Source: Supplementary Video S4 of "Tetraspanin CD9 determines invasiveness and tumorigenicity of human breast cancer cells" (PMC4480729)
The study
The authors grow human breast cancer cell lines together with human bone marrow-derived multipotent mesenchymal stromal cells (MSCs), film live contacts between the two cell types, and test what the membrane protein CD9 does in cancer cell shape, adhesion and behaviour towards the stromal cells.

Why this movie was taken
It is a close view of the two cell types in a 1:1 co-culture, plated overnight before filming. MDA-MB-231 cancer cells carry CD9 fused to GFP (green, showing where CD9 is). MSCs were transiently transfected with β-actin-mCherry (red, showing actin in the stromal cells). CD9 was not knocked down or blocked here. Single panel, green and red overlaid. Imaging is live TIRF, which lights only about the lowest 100-150 nm of the cells, next to the coverslip. One image every 15 min for 6 h (25 frames), at controlled temperature. Scale bar 25 µm.

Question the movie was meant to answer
When a cancer cell and a stromal cell meet, how do they behave, and what happens to the green and red signals of each over time?

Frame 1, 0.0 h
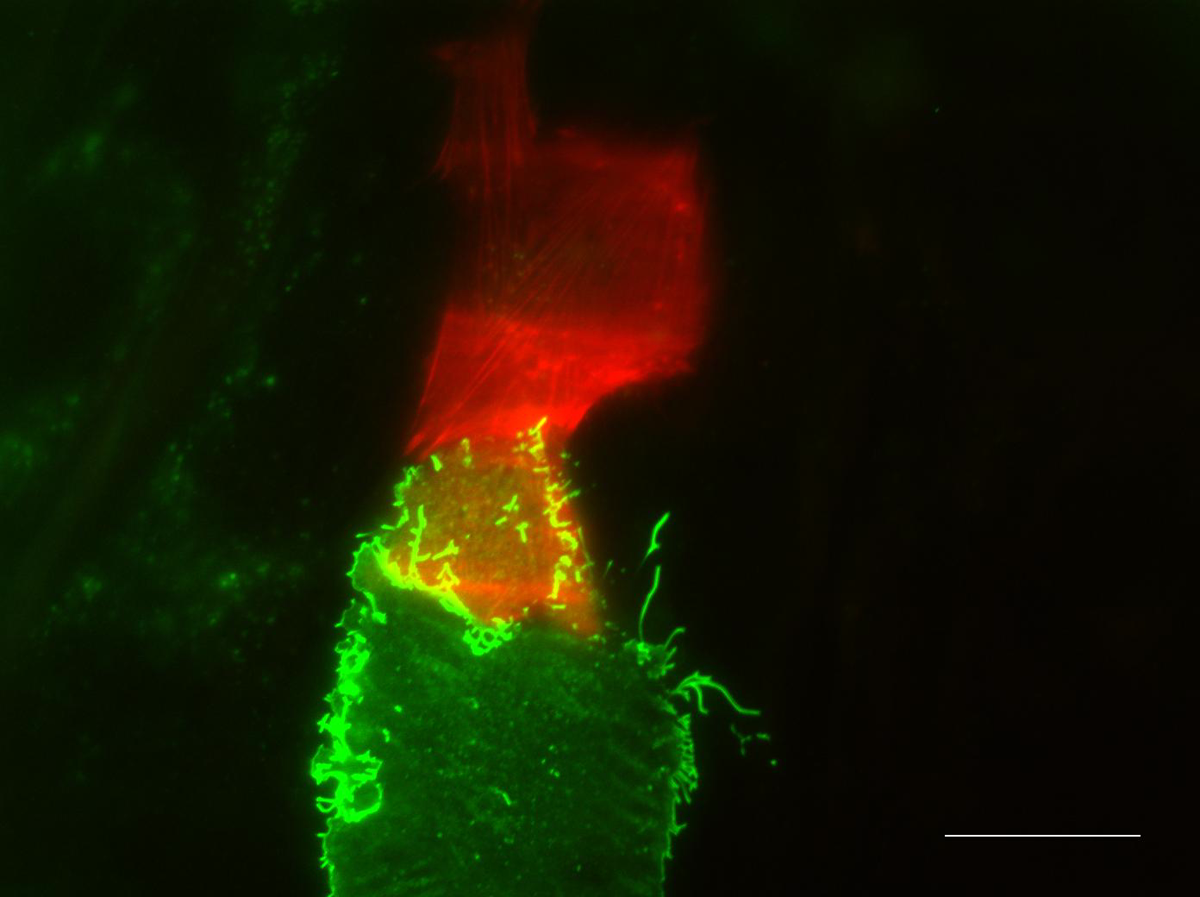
Two cell types that meet in breast tumours are already in contact here after a night of co-culture. The MDA-MB-231 cancer cell reports CD9, a tetraspanin that sits in the plasma membrane and organises partners such as integrins into adhesion- and signalling-related microdomains. The stromal cell reports β-actin, whose bundled filaments, pulled on by myosin II, normally anchor at focal adhesions and let an MSC grip and tension its substrate. The experiment asks how the two cells treat each other once they touch, with CD9 function left intact.

The cancer cell is broadly spread, with CD9 fairly even over its ventral membrane but concentrated in a convoluted, ruffled margin and in long thin processes, either filopodia or retraction fibres; one frame cannot say which. The MSC is flat and angular, its straight stress fibres suggesting it is under tension. Its actin is about twice as bright in a sharply bordered sheet next to the contact, which probably means a second actin layer there or membrane held closer to the glass.

Beyond that sheet lies a zone carrying both signals, with an even CD9 layer at least as strong as the cancer cell's own and short CD9-rich protrusions along its edges. The MSC may be layered thinly with cancer membrane there, though which is underneath is unclear. CD9 membrane handed to the MSC, or stromal actin already passed to a cancer cell, could look the same. Faint CD9-channel puncta nearby may be shed membrane, other cells or autofluorescence.

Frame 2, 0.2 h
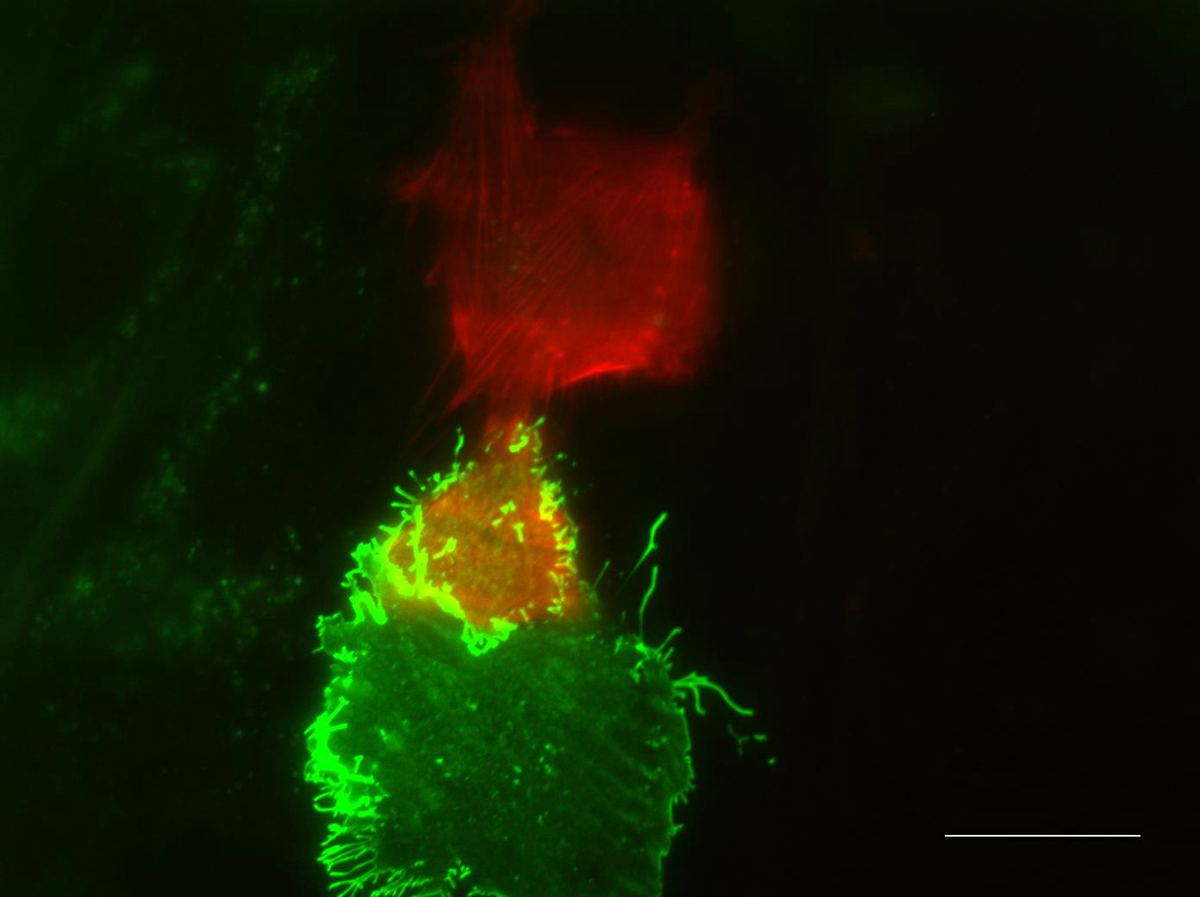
The MSC is pulling its main body away from the contact while part of it stays held there. The broad actin sheet that ran into the shared zone has narrowed to a neck within 15 minutes. Thin straight strands mark its former flank, as retraction fibres do when an edge withdraws faster than its adhesions release. A concave, actin-rich arc now borders the body beside the neck, probably a contractile myosin II bundle. On the opposite flank the MSC has put out a small spiky protrusion, too little to show directed migration away.

The shared zone has tapered with the neck, yet its actin remains strong and its CD9-rich projections persist, so the contact holds. Whether adhesion to the cancer cell or to the glass anchors it is unclear.

The cancer cell's lower flank has also drawn in, leaving parallel CD9-rich fibres. Its long processes on the opposite side barely moved, which favours anchored retraction fibres over exploring filopodia there.

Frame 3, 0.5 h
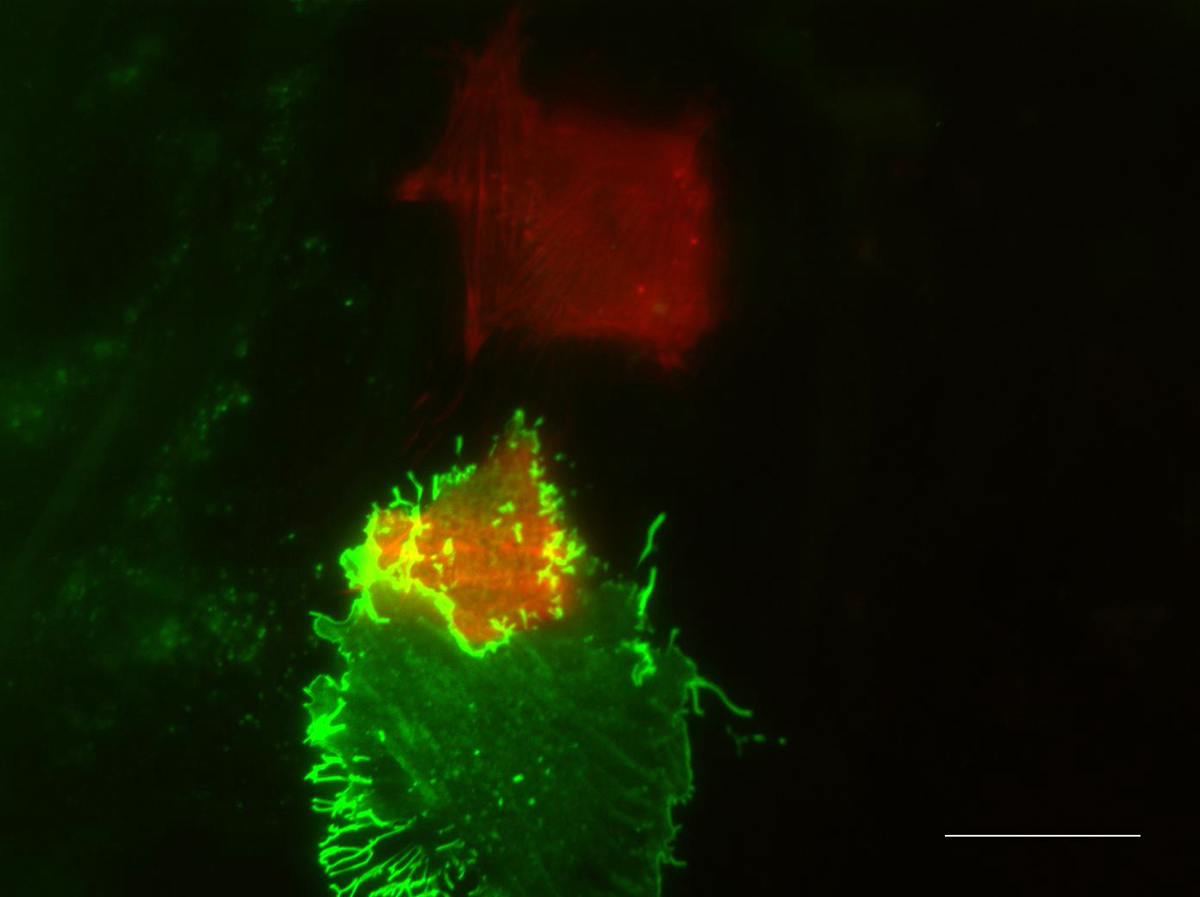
The MSC's link to the contact zone has given way, at least near the glass. The actin neck has gone, and the stromal body now ends in a fairly straight edge with a drawn-out corner, across a gap holding only faint retraction fibres. Continued contraction probably thinned the neck until it snapped or detached, though a thin bridge lifted above the TIRF layer would also disappear. The bright actin sheet that lined the contact side of the body, and the arc beside the neck, have vanished too. This fits tension relaxing there, or an overlapping layer sliding off.

The actin left in the shared zone stays strong and has reorganised into bands running across the former neck axis, with spread toward one side. It is therefore not inert residue: it could be a severed MSC fragment, a still-tethered lobe or a separate stromal cell lying there. CD9-rich membrane has thickened at that side and still rims the zone.

The cancer cell's lower flank keeps withdrawing, its CD9-rich retraction fibres lengthening and branching. This makes pulling on both sides of the contact plausible.

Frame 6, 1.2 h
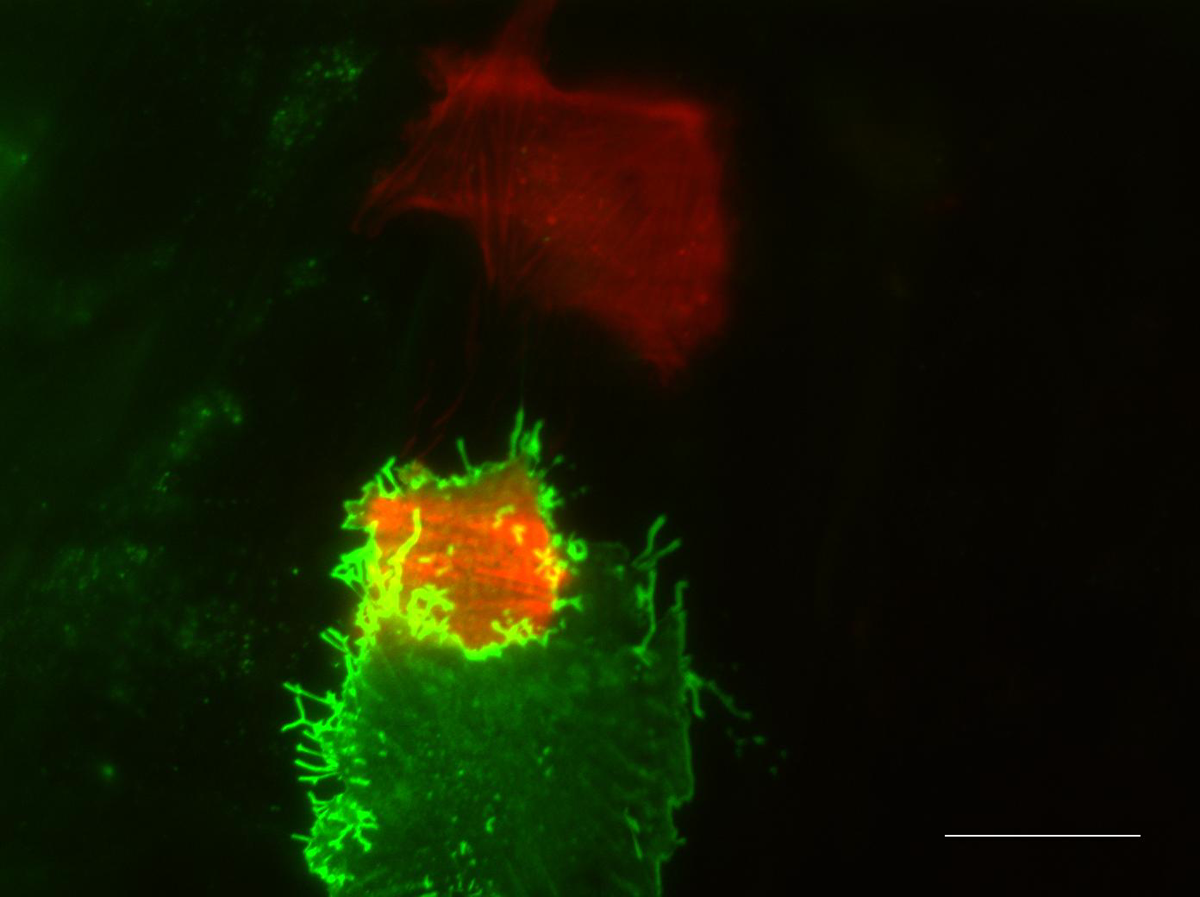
The actin left at the contact is behaving like living, contractile cytoskeleton. As its drawn-out tip pulls in and its opposite corner spreads, the patch becomes compact and four-sided, and its actin brightens into parallel, stress-fibre-like bundles; concentration by contraction or closer apposition to the glass could both contribute. The CD9-rich rim follows these edges, even those facing away from the cancer cell. The patch is therefore either closely enveloped by cancer membrane or a separate double-positive cell, a possibility not raised earlier. Beside the main cancer cell, the smooth CD9 border breaks into a sharp mesh of processes while the actin over it is dim and blurred, so the patch probably rides above cancer membrane on that flank.

The MSC body does not reconnect. Its former contact corner withdraws further, leaving a long retraction fibre, while its small lateral spike grows into a fibre-bearing protrusion. At its opposite end, away from the contact, a strip of actin begins to brighten along the margin by 1.2 h.

The cancer cell's lower flank did not simply keep withdrawing, as I suggested: membrane re-spread between the fibres, pushed out a lobe, then retracted, leaving branched fibres. Such cycling suggests continued probing.

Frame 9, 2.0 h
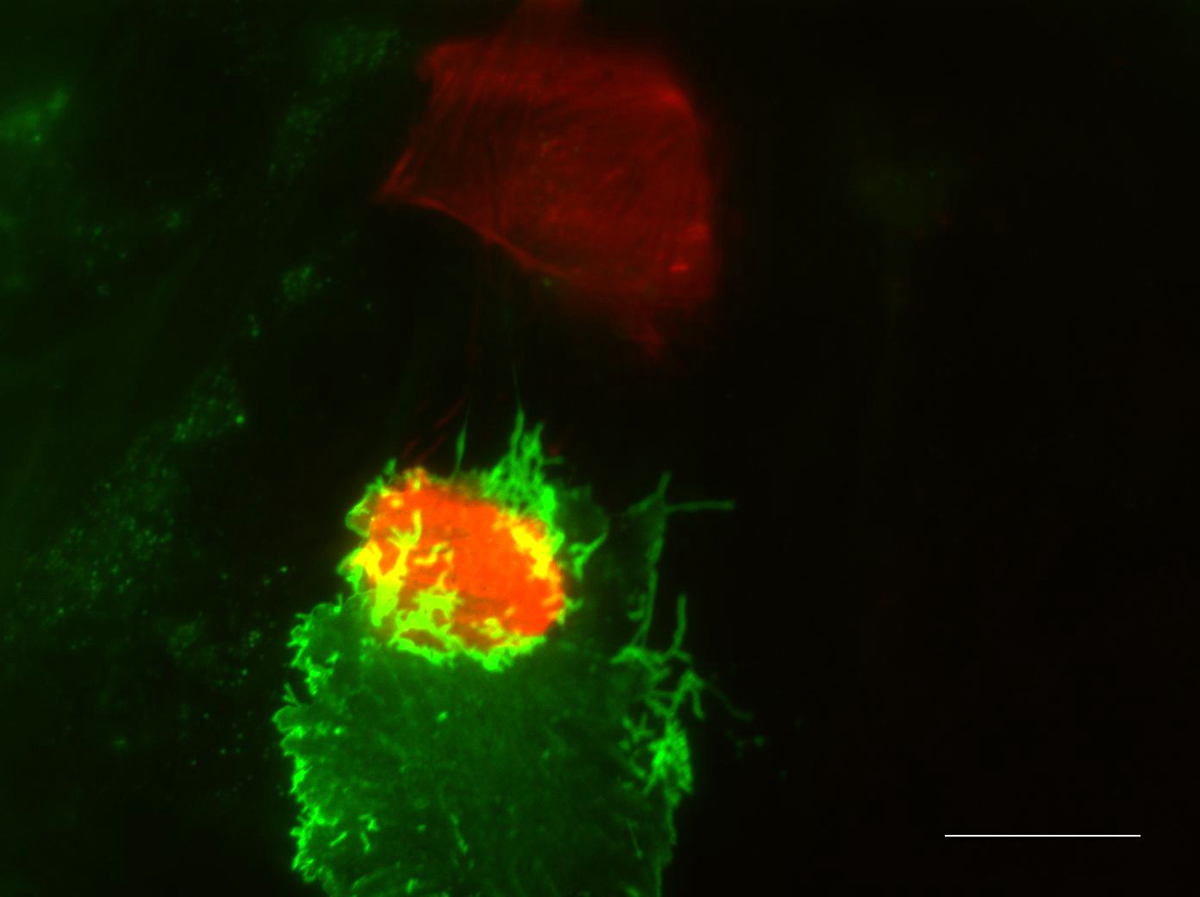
The patch at the contact is pulling in its corners and rounding up rather than spreading. Its corner facing the MSC body withdraws early in the interval, leaving a tuft of CD9-rich fibres with little actin, and its outline turns oval while its area hardly changes. Its actin signal brightens strongly from the free flank inward; by 2.0 h about a third of it is at the top of the display range, which hides the bundles there, while they remain visible in the dimmer parts. Probably cortical contraction now outweighs its adhesions, though closer apposition to the glass could also brighten the signal. The MSC body keeps a steady brightness, so a change of exposure does not explain it. These CD9-positive trails suggest that CD9 membrane lies on the patch itself or sleeves it tightly, which still does not settle whose cell it is. The CD9 mesh on the cancer-facing flank persists.

The cancer cell shifts its margin sideways: on one flank membrane fills in between former fibres as a broad lobe, while the opposite flank draws back into branched fibres.

The MSC body stays separate. A broad actin band flares along its end away from the contact, strongest at 1.5 h and weaker by 2.0 h, probably a passing contractile zone or a fold pressed to the glass. Its notched contact-side edge smooths into an actin-lined arc strung between two corners, as expected of a contractile bundle held at anchored ends.

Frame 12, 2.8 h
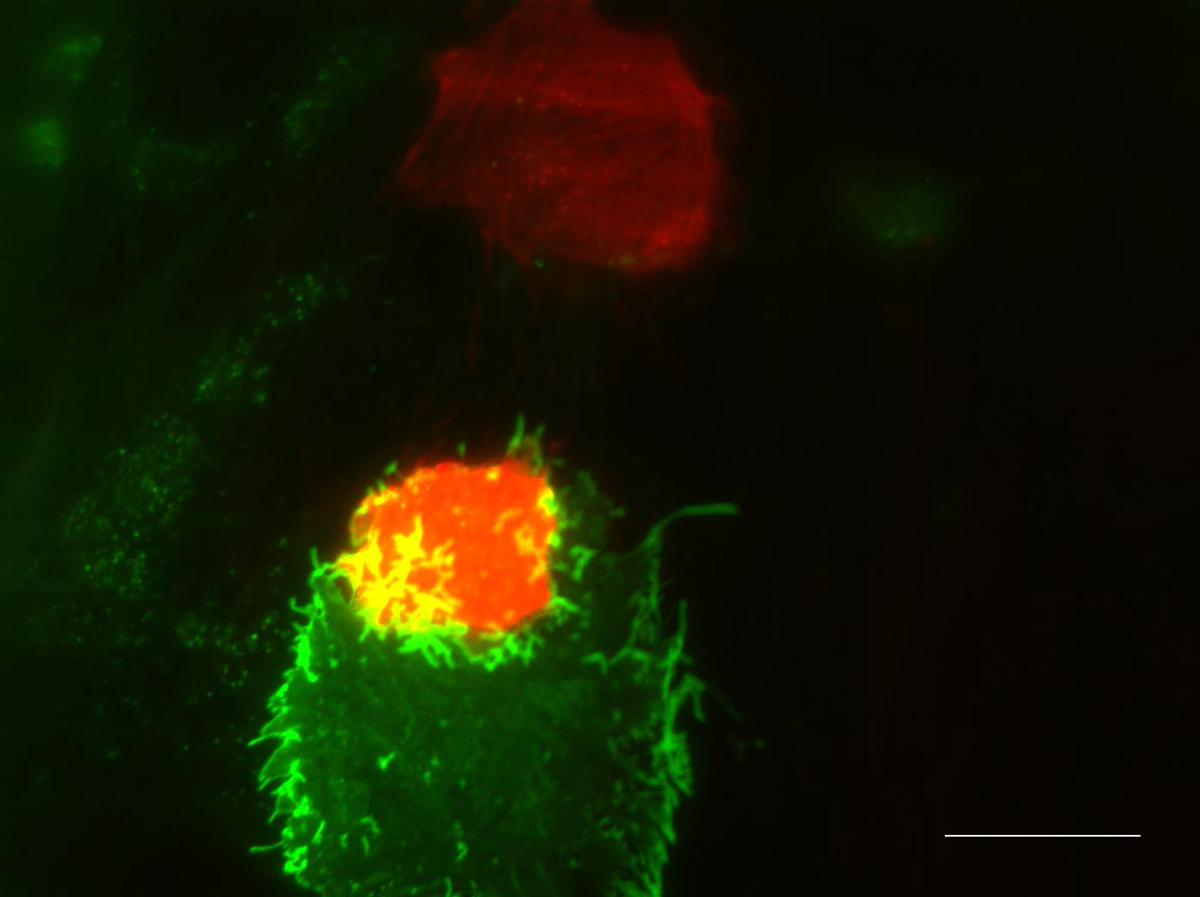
The patch at the contact reverses its rounding and spreads, gaining about 14% in area between 2.0 and 2.8 h. Dense actin refills the base of the CD9-rich tuft left on its MSC-facing side, and that edge becomes fuller as the tuft shortens. A small corner on the other side pushes out, then draws back. My earlier reading of steady contraction was therefore too simple: the patch still protrudes and retracts, as living cytoplasm would. Its actin signal is now too near saturation to show the bundles.

The CD9 mesh holds its pattern on the side nearest the cancer cell while the CD9 rim facing the MSC thins. This suggests a lasting membrane interface, but not whose cell the patch is.

The cancer cell first extends scalloped lobes along one flank, then pulls back between them, leaving anchored spikes.

The MSC body loses its trailing corner, which draws back by about 8-9 µm, and its taut arc gives way to a stepped, blunter margin, probably as end anchors release. A few faint CD9 puncta lie along it, possibly shed cancer membrane, though autofluorescence remains possible.

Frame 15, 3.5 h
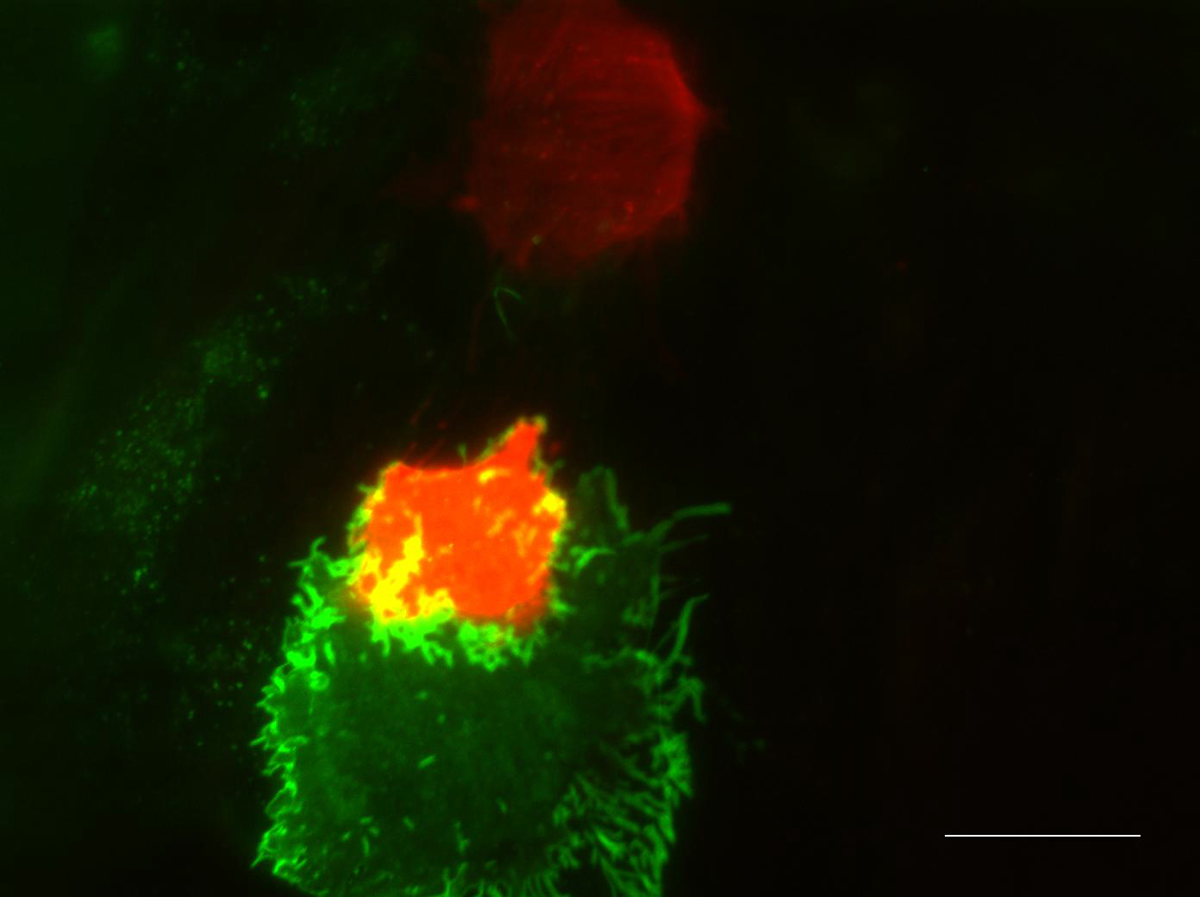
The patch at the contact is spreading again toward the MSC body, apparently along its own trail. Its actin first fills the base of the CD9-rich tuft, then lengthens into a horn that broadens by 3.5 h, with CD9 still lining its edge and tip. Daughter cells after division also re-spread along retraction fibres, which keep a memory of the former footprint [PMC7614879]. The margin between the horn and the opposite corner bows inward, probably as contractile actin pulls between two adhesions.

The patch meanwhile draws in beside the cancer cell's left flank, and the overlapping CD9 mesh shrinks there. Opposite the horn, a wedge of dimmer actin widens among the mesh on the cancer side. The interface I called lasting therefore persists but remodels.

The cancer cell extends a thin lobe beside the patch, while its lower right flank retracts and leaves many parallel CD9-rich fibres.

The MSC body loses most of its left protrusion and narrows, suggesting adhesions there released. A forked CD9-positive filament emerges beneath its margin: it could be cancer membrane left behind or carried by the MSC, but its origin is not visible.

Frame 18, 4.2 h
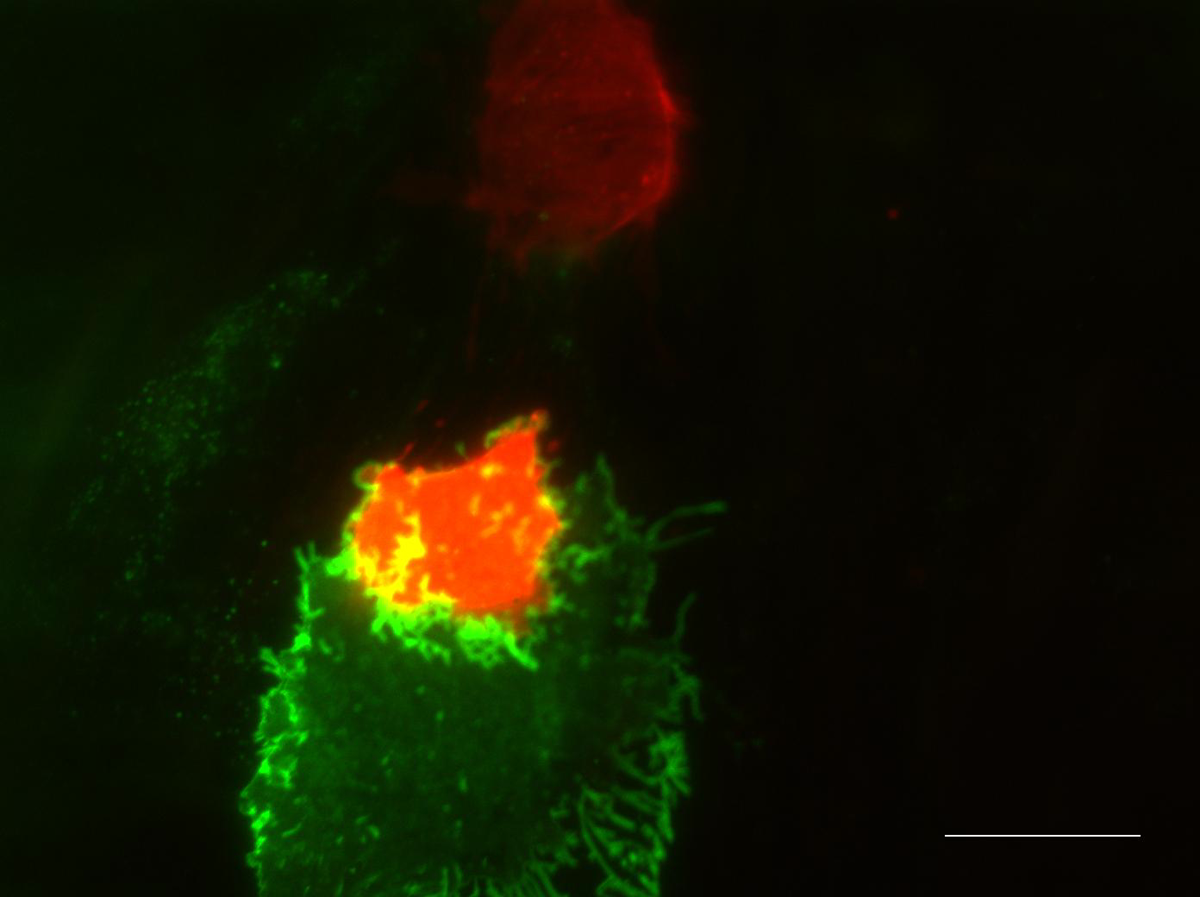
The patch at the contact now holds its ground, probably tensioned between two anchored corners. Its horn narrows at the tip and then widens at the base, while the inward-bowed edge persists, so the re-spreading toward the MSC has slowed. At the opposite corner a small CD9-lined loop with little actin appears by 4.2 h, probably a bleb or a curled ruffle. Membrane bulging there fits a CD9-positive surface on the patch itself, though a cancer cell sleeve could do the same.

On its cancer-facing side the CD9 mesh persists and lengthens slightly, so the shrinkage I noted did not continue. The cancer cell pulls its thin lobe beside the patch back to a spike, and its left margin draws in, then re-spreads as looped lobes.

The MSC body narrows by about 5 µm while its contact-side edge nearly stalls, moving back less than 2 µm and trailing faint actin fibres toward the contact. Its actin is concentrated along its right margin, so the pull is mainly inward from the sides here. The forked CD9 filament fades by 4.0 h, through breakage, retrieval or lifting out of the TIRF layer.

